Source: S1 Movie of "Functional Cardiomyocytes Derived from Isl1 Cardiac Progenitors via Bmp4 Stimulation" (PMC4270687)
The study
The authors differentiate mouse embryonic stem cells (AHF-GFP line, in which a mef2c enhancer fragment drives GFP in Isl1-expressing progenitors of the anterior heart field) as embryoid bodies. They sort the GFP+ progenitors at day 5.5, culture them on fibronectin with Bmp4 (25 ng/ml) or vehicle, and test what Bmp4 does to their cardiac differentiation and to the function of the resulting cells.

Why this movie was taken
It shows live cells grown from the sorted progenitors with vehicle only, the control for a companion movie of a Bmp4-treated culture. The cultures were followed for up to 6 days; the exact day filmed is not given. It is a single panel that looks like plain transmitted light, with no fluorescent marker visible; the imaging mode is not stated. There are no labels, clock or scale bar, and the frame interval and magnification are not stated.

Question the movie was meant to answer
Do cells derived from the sorted progenitors without added Bmp4 show any contractile activity, and if so, where and in what pattern?

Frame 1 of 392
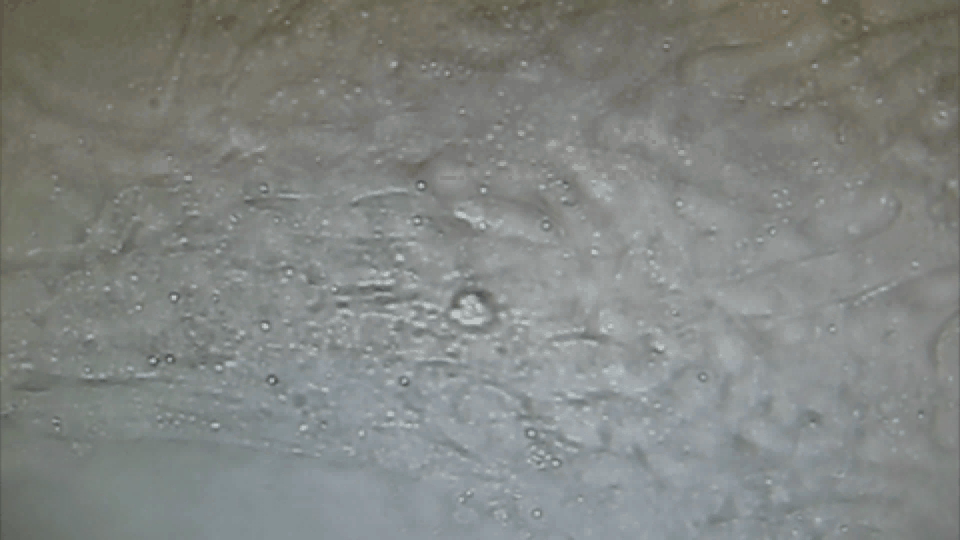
These cells descend from sorted anterior heart field progenitors, Isl1-expressing cells that in the embryo build the outflow tract and right ventricle and, in other work, can become cardiomyocytes, smooth muscle or endothelium. The ones that commit to cardiomyocytes assemble sarcomeres and calcium-handling machinery. Each action potential then lets calcium in, triggers more release from internal stores and shortens the myofibrils, while gap junctions can spread the excitation so that neighbours beat together. Bmp4 signalling, through Smads, is one cue known to influence that choice. This vehicle culture tests what the progenitors achieve without added Bmp4, relying on their own program, serum or signals from each other.

At this moment the cells form a spread, nearly continuous layer on fibronectin, with faint, low-contrast borders and long, tapered edges. In one broad band the texture runs in parallel streaks, so the cells there are probably elongated and aligned, which could suit muscle but equally fibroblast-like or smooth muscle cells. A rounded, refractile body sits on this band, perhaps a loosely attached or dying cell or a small clump. No striations are resolved, and a single still cannot reveal beating, so identity and contractility remain open; rhythmic, local shortening and relaxation would be the evidence.

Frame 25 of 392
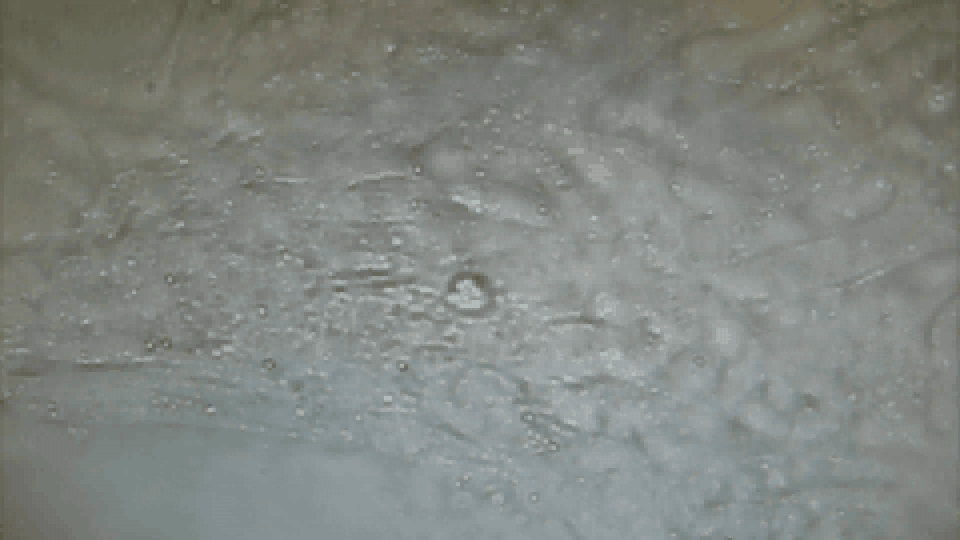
The cell layer shows no contraction over this interval. Every landmark, from the aligned streaks and the rounded refractile body to the far edges of the sheet, moves the same way by the same small amount, and the spacing between them holds. That is the whole dish or camera drifting, not cells pulling. A beating cardiomyocyte would draw its own attachments and its neighbours inward and then let them spring back, so the displacement would be greatest near the active cell and would reverse.

The streaked cells keep their length and alignment, so this alignment still does not mark them as working muscle. They may be non-muscle or smooth-muscle-like derivatives, or immature cardiomyocytes whose sarcomeres or calcium handling cannot yet produce a visible twitch. They could also be cardiomyocytes resting between infrequent beats: with the frame interval unknown, this stretch may be too short to catch one. The rounded body stays in place relative to the sheet, so it is probably attached rather than floating free.

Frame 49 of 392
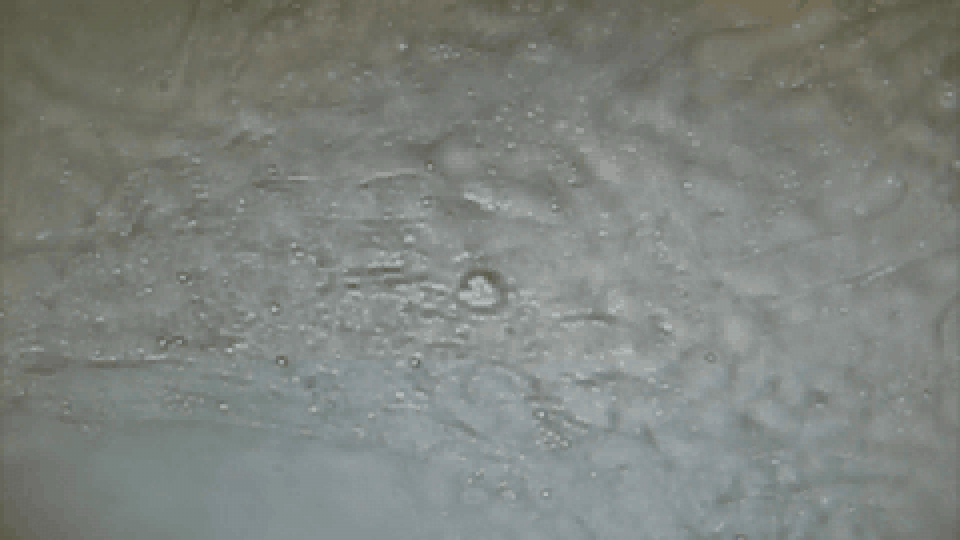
The cells still show no distinguishable contraction. The aligned cells, the rounded body and the surrounding sheet all carry on drifting together, with small shared jerks that would be easy to mistake for beats. Against its immediate neighbours, the rounded body shows no clear pull and recoil, and the streaked cells keep their length. Any remaining differences are no larger than the flicker between frames.

The silence now spans two consecutive stretches, which slightly weakens the idea of cardiomyocytes caught between infrequent beats, though the missing time scale keeps it open. Lack of shortening does not show that the progenitors failed to enter the cardiac lineage. Committed cells could express sarcomere proteins yet lack organised myofibrils, pacemaker currents or calcium release strong enough for a visible twitch. Non-muscle or smooth-muscle-like cells would look equally still at this speed. Telling these apart would take lineage markers or calcium imaging, which this movie does not provide.

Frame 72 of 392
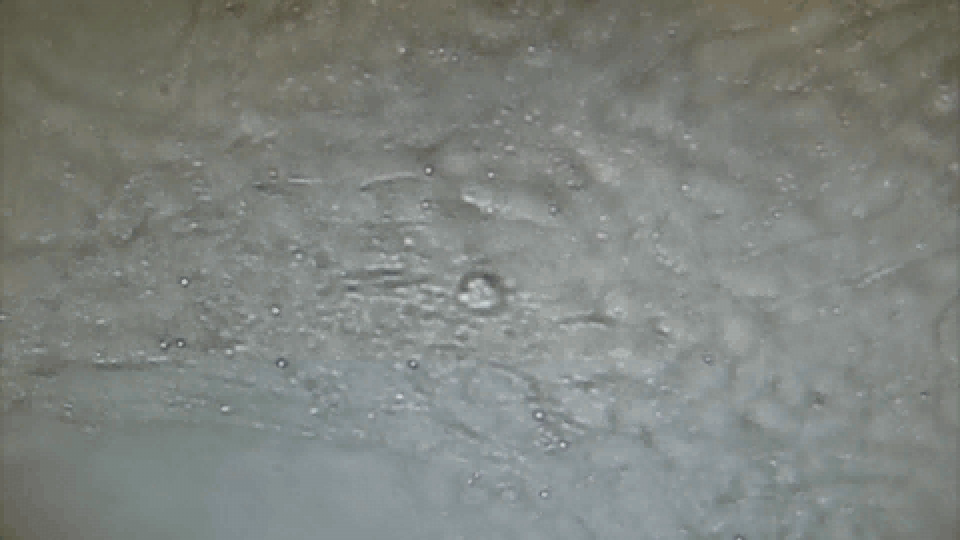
A patch of cells around the rounded body now contracts and relaxes, the first beat in this movie. From about frame 50 the cells just beyond the body, on the side away from the streaks, jerk along the band toward it. A small dark spot there covers about a quarter of the body's width within three to four frames, holds until about frame 58, and is nearly back by 66. The rounded body and granules below it are drawn the same way by less, and cells far out on the sheet barely move. Such local, unequal movement with recoil is contraction, not the drift the whole layer shares.

A brief twitch with fast shortening and somewhat slower return is what cardiomyocytes produce when calcium is released onto organised myofibrils and then pumped away. Neighbours are probably dragged through adhesions, or contract with the same patch. The cells neither crawl nor divide, so the movie probably spans seconds at video rate. One beat does not give a rhythm, and without markers the cardiomyocyte identity is inferred from the movement.

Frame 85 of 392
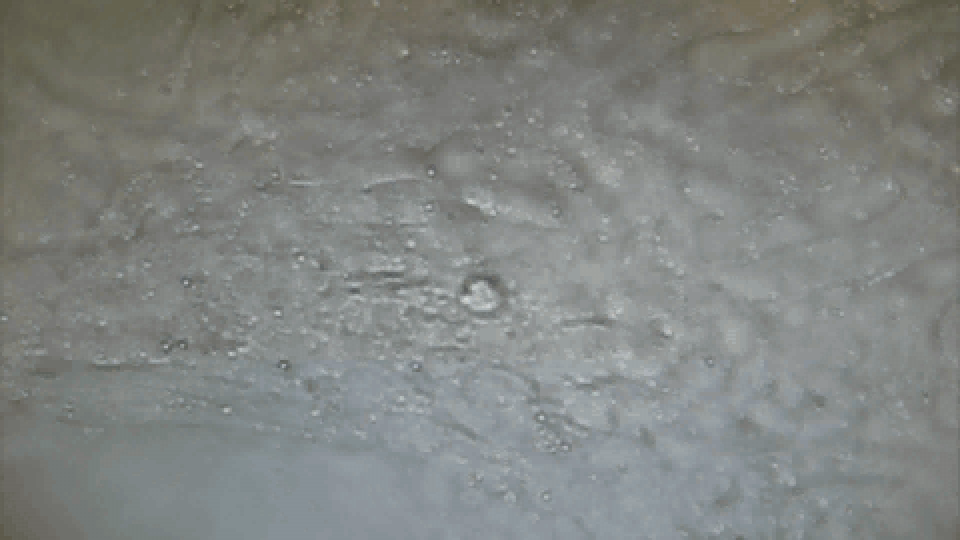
The contractile patch is at rest between beats. The rounded body, the cells just beyond it that jerked toward it near frame 51, the streaked cells and granules across the sheet keep their spacing. The small step late in the interval carries them all the same way by nearly the same distance. A contracting cell would instead strain the sheet unevenly, pulling nearby granules inward while distant ones stayed put.

Rest of this kind is expected in muscle: once calcium has been cleared, crossbridges detach and stretched cells and adhesions restore the resting spacing until the next excitation. The quiet here is therefore compatible with slow spontaneous beating and does not show that the beat was a single event. The surrounding cells hold a steady tension that non-muscle cells, smooth-muscle-like cells or inactive cardiomyocytes could all maintain.

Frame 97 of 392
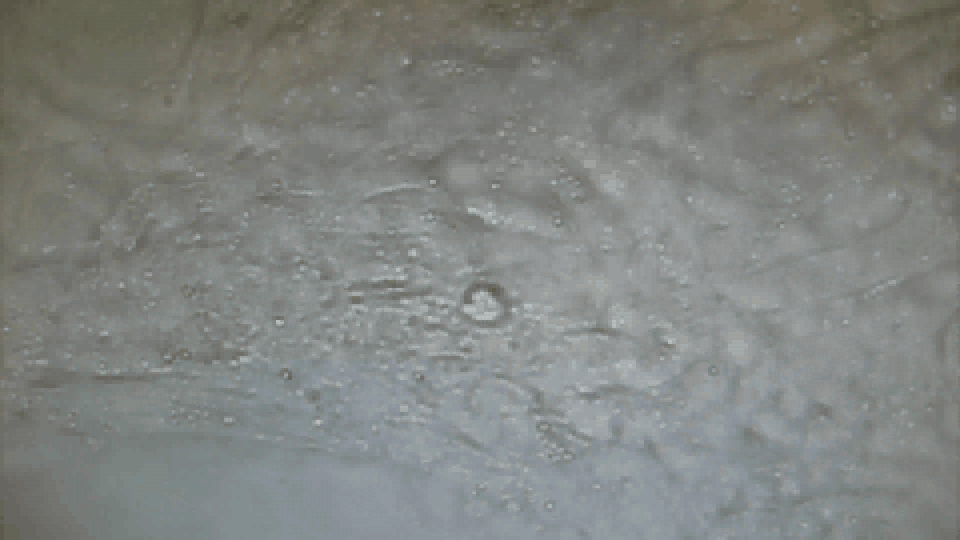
The contractile patch stays relaxed, with no local shortening or recoil. The rounded body, the cells beside it that moved in the beat near frame 51, and granules far out on the sheet all shift the same way by nearly the same distance, so the layer between them is not being strained. At the end of the interval the granules fade while some long cell edges toward the periphery become clearer. Because this happens abruptly and across the whole field, it probably reflects image encoding, not a contraction lifting the sheet.

The rest since that beat has now lasted about three times as long as the beat itself. If cardiomyocytes drive the patch, their membranes are probably between spontaneous action potentials, with calcium low and myofibrils slack. Whether the patch beats regularly or only occasionally needs a second event.

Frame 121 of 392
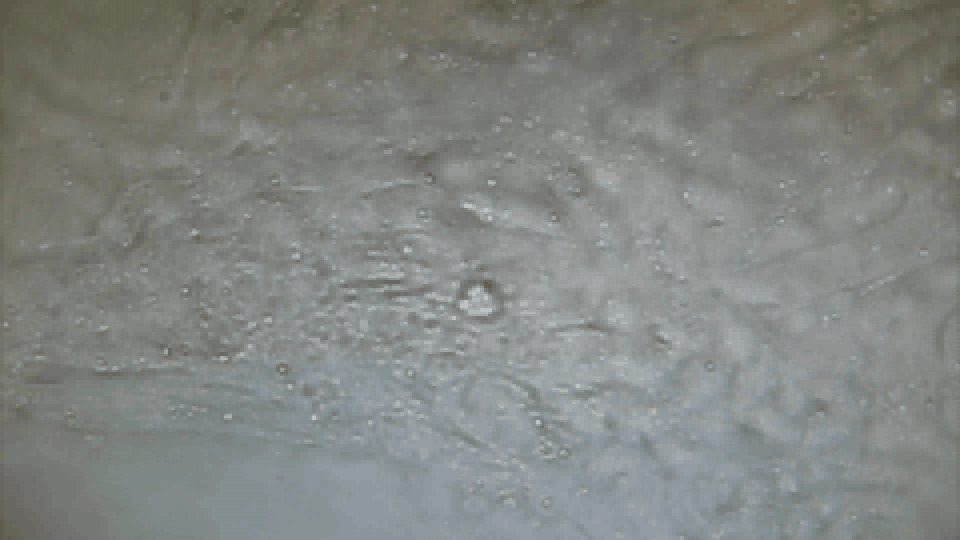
The patch around the rounded body beats again, about 60 frames after its first beat. From about frame 110 the cells just beyond the body shorten the distance to it along the band. The dark spot there again shifts by about a quarter of the body's width, peaks near frame 117, and by 121 has already come about half-way back. The pull is greatest just beyond the body, on the side away from the streaks. It is smaller at the rounded body and the granule below the streaks, and negligible far out on the sheet.

The same neighbours are pulled the same way with a similar time course, which favours one fixed contractile site over drift. Probably a few cardiomyocytes lie here, each twitch following calcium release onto myofibrils. The rounded body rides on the moving tissue rather than changing shape, so it is more likely a passenger than the source. Two beats make repeated spontaneous activity likely, but one interval cannot yet show that it is regular.

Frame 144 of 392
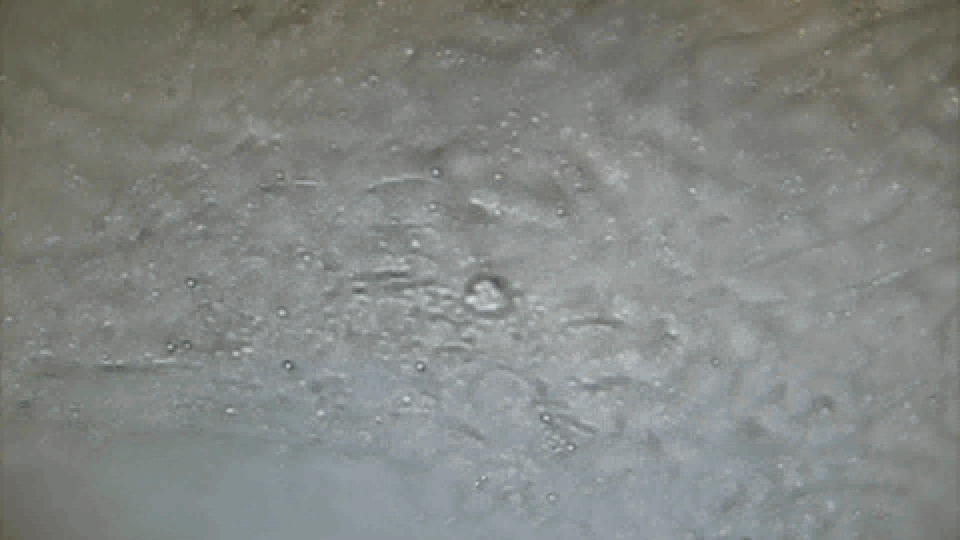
The contracted patch finishes relaxing and then rests. The cells beyond the rounded body, already about half-way back at frame 121, regain their resting distance from it by about frame 125, while the whole field drifts. For the rest of the interval they, the rounded body and the streaked cells show no new local pull; slight differences between regions grow with the drift and vanish when the image refreshes after frame 144.

The recovery is quick and essentially complete at the site of greatest movement, as elastic recoil after a muscle twitch would be. If cardiomyocytes drive it, calcium is probably being pumped back into stores and out of the cell, so crossbridges let go and stretched cells and adhesions restore the spacing. The whole twitch from first shortening to rest takes about 15 frames, like the earlier one, so calcium is probably cleared in a similar way each time. The outer sheet keeps its spacing, so the activity is local.

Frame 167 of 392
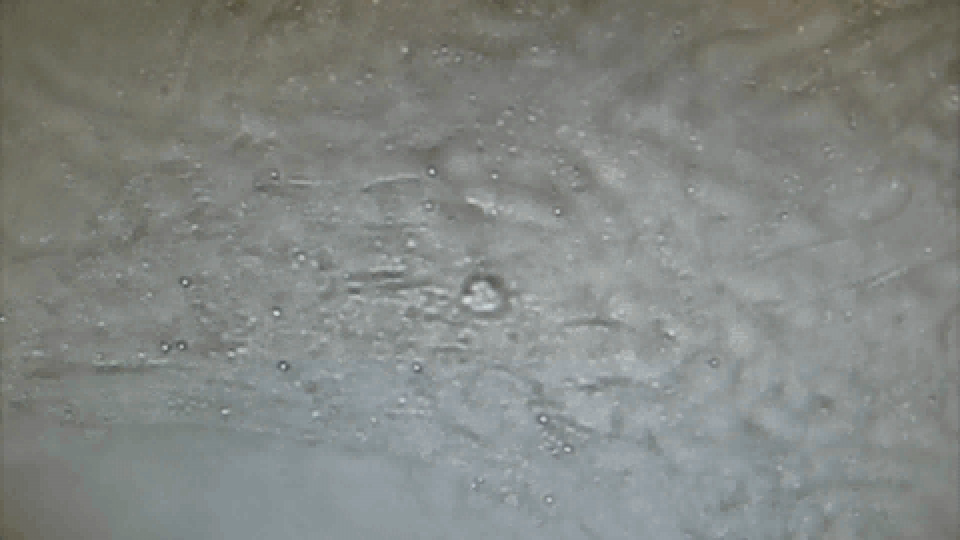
The contractile patch rests through this interval. The rounded body, the cells beyond it and the streaked cells keep their relative positions with no pull or recoil. The whole layer instead appears to enlarge slowly and evenly, by under one percent, along and across the band alike. Shortening cells would draw neighbours inward along one axis, so this is a change in magnification and not cells stretching.

That optical change is slow and uniform, unlike the earlier beats, which were brief, returned within about 15 frames and were confined to one patch, so it does not account for them. The long quiet phase fits a patch of muscle that is excited only at wide intervals. Its pacing could come from a few immature cardiomyocytes with slow spontaneous depolarisation, though nothing here reports membrane voltage or calcium. Cells elsewhere hold steady tension, and their lineage remains open.

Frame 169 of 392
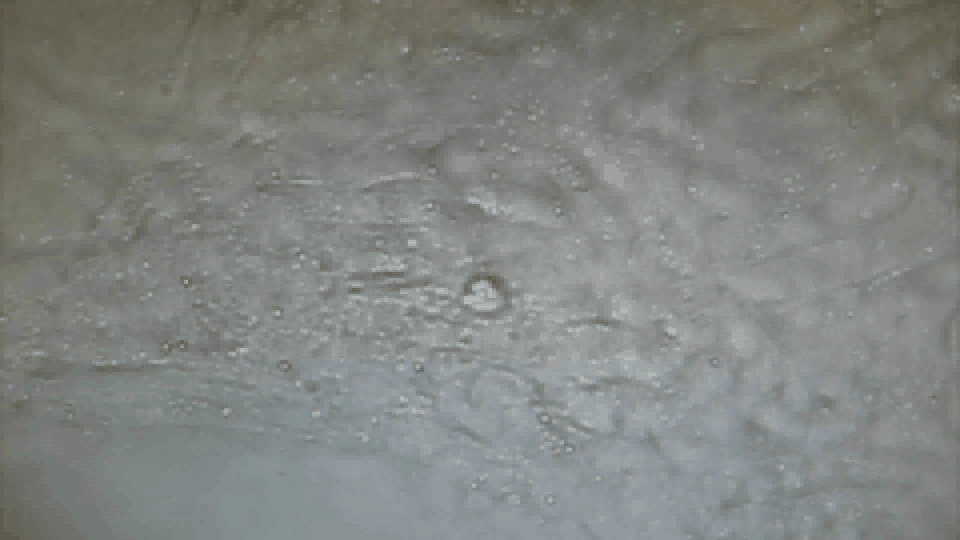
The contractile patch remains relaxed over these two frame steps. The rounded body, the cells just beyond it that moved in both earlier beats, the streaked cells and the surrounding granules keep their spacing to within about the measurement limit.

The sudden crispness of cell edges and dimming of granules appear across the whole sheet in a single step, with blocky texture. This repeats the change noted at frame 97 and points to image encoding, so it is not evidence of cells changing shape or tension.

The patch has now rested for over forty frames since its second beat. The earlier rest was about as long, so the stillness is what a slowly paced group of cardiomyocytes would show between excitations.

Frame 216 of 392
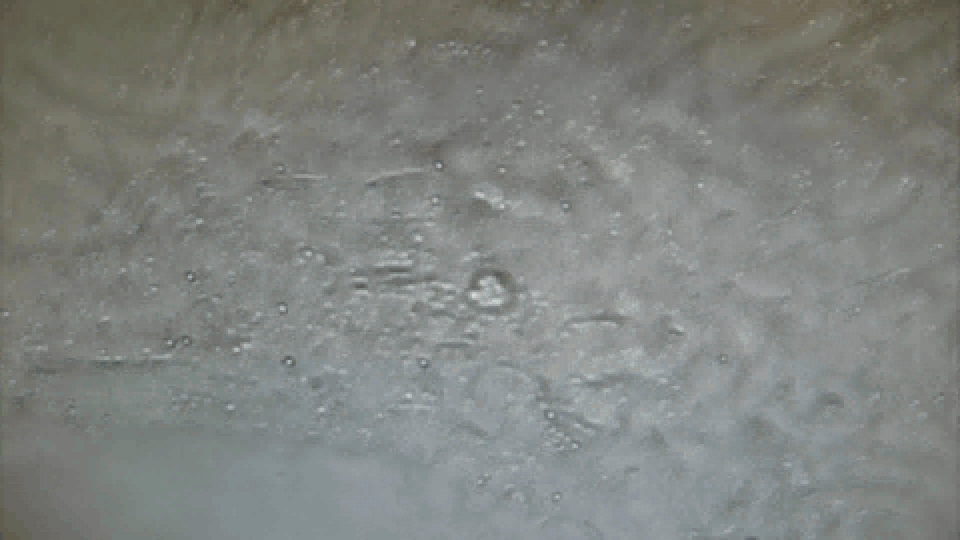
The patch around the rounded body beats a third time, about 70 frames after its second beat. From about frame 180 the cells just beyond the body are drawn along the band toward it, peak near frames 185-187 and are nearly back by 193. At the same time the streaked cells shift across the band, and granules on the far side of the streaks move slightly the opposite way, toward the body. Cells from both sides are thus pulled inward, as a contracting patch would do, while the outer sheet hardly moves.

Three beats with the same place, direction and duration, about 60 and 70 frames apart, point to a slow spontaneous rhythm. The most likely source is a small group of cardiomyocytes with organised myofibrils, paced by their own recurrent excitation. After the beat the patch rests. The larger step in the last few frames carries all landmarks together with slight uniform enlargement, so it is not another contraction.

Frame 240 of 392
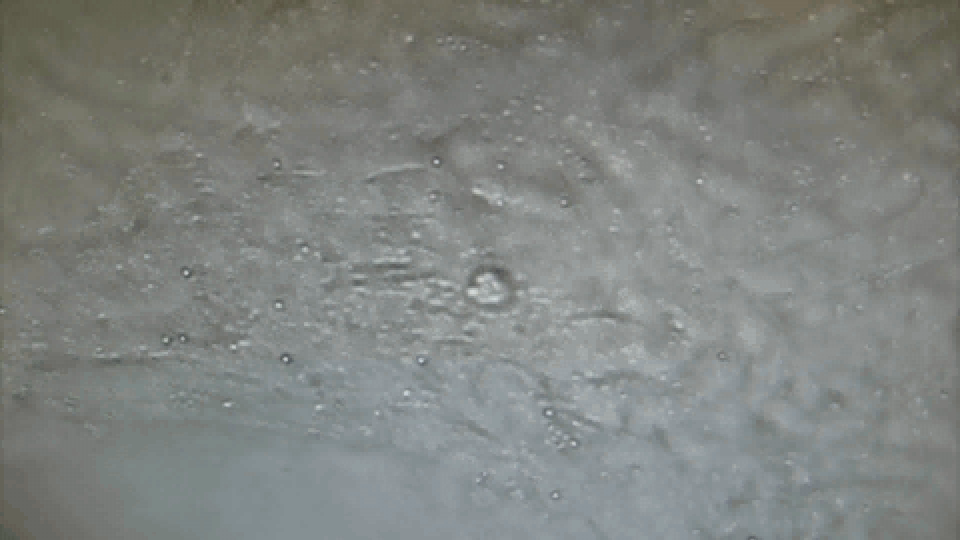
The contractile patch rests again after its third beat, with no shortening or recoil. The rounded body, the cells just beyond it, the streaks and the granules hold nearly still at first, then step together late on. Landmarks spread slightly both along and across the band. Shortening cells would draw neighbours together toward the patch, so this even spreading is a small magnification change, as at frame 167.

The rest fits the pattern so far, a twitch of about 15 frames followed by a pause of about 50. During the pause calcium in the active cells is presumably low and their myofibrils slack, while adhesions hold the layer at its resting spacing. The steady outer sheet could consist of non-muscle cells, smooth-muscle-like cells or cardiomyocytes that are not being excited, and the movie does not tell these apart.

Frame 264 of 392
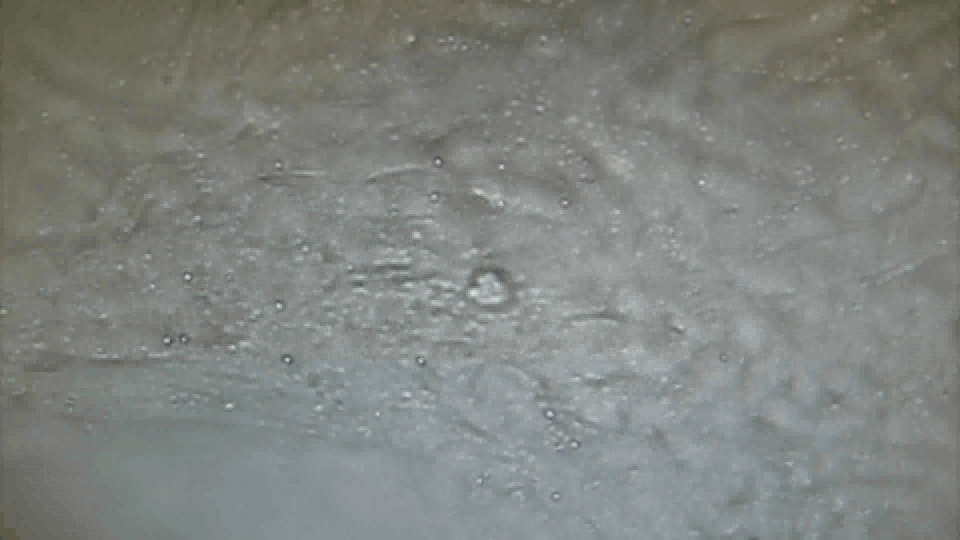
The patch around the rounded body beats for the fourth time, about 65 frames after the third. From about frame 245 the cells just beyond the body are pulled along the band toward it by about a quarter of its width. They stay there until about frame 254 and are nearly back by 260. The rounded body and the granule clump below it follow by less, the streaked cells shift across the band, and granules on the far side of the streaks move slightly toward the body. The granule below the streaks recovers more slowly than the rest.

Four beats spaced 60-70 frames apart make this a regular slow rhythm, which random drift or focus change would not give. Probably cardiomyocytes around the rounded body shorten as calcium rises, and stretched cells and adhesions restore them as it falls. The slower granule may sit on softer or more viscous tissue. The outer sheet shows no matching pull, so its cells are probably non-contractile or not coupled to the active patch.

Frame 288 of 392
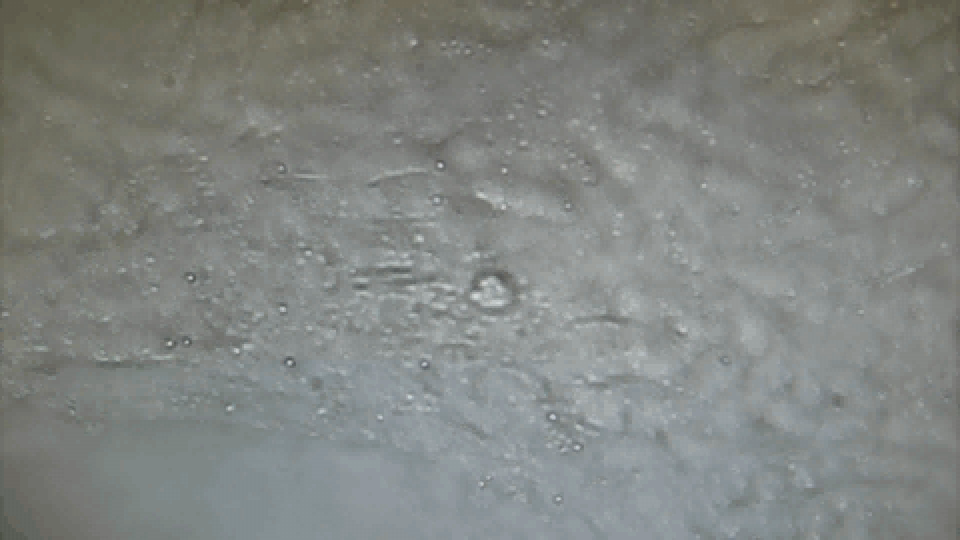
The contractile patch is relaxed between beats. The rounded body, the cells just beyond it, the granule below the streaks and the granules above the band move slowly together, and their spacing along the band varies by no more than the measurement scatter. The whole field is drifting, without the uneven strain that shortening cells impose on their neighbours.

This pause is expected after the fourth beat and does not argue against it. Heart muscle cells that pace themselves slowly spend most of each cycle at rest, and here the twitch fills only about a fifth to a quarter of it. The slow pace could reflect weak pacemaker currents or infrequent calcium release in young cells, but neither is measured. Cells of the outer sheet continue to hold steady cytoskeletal tension.

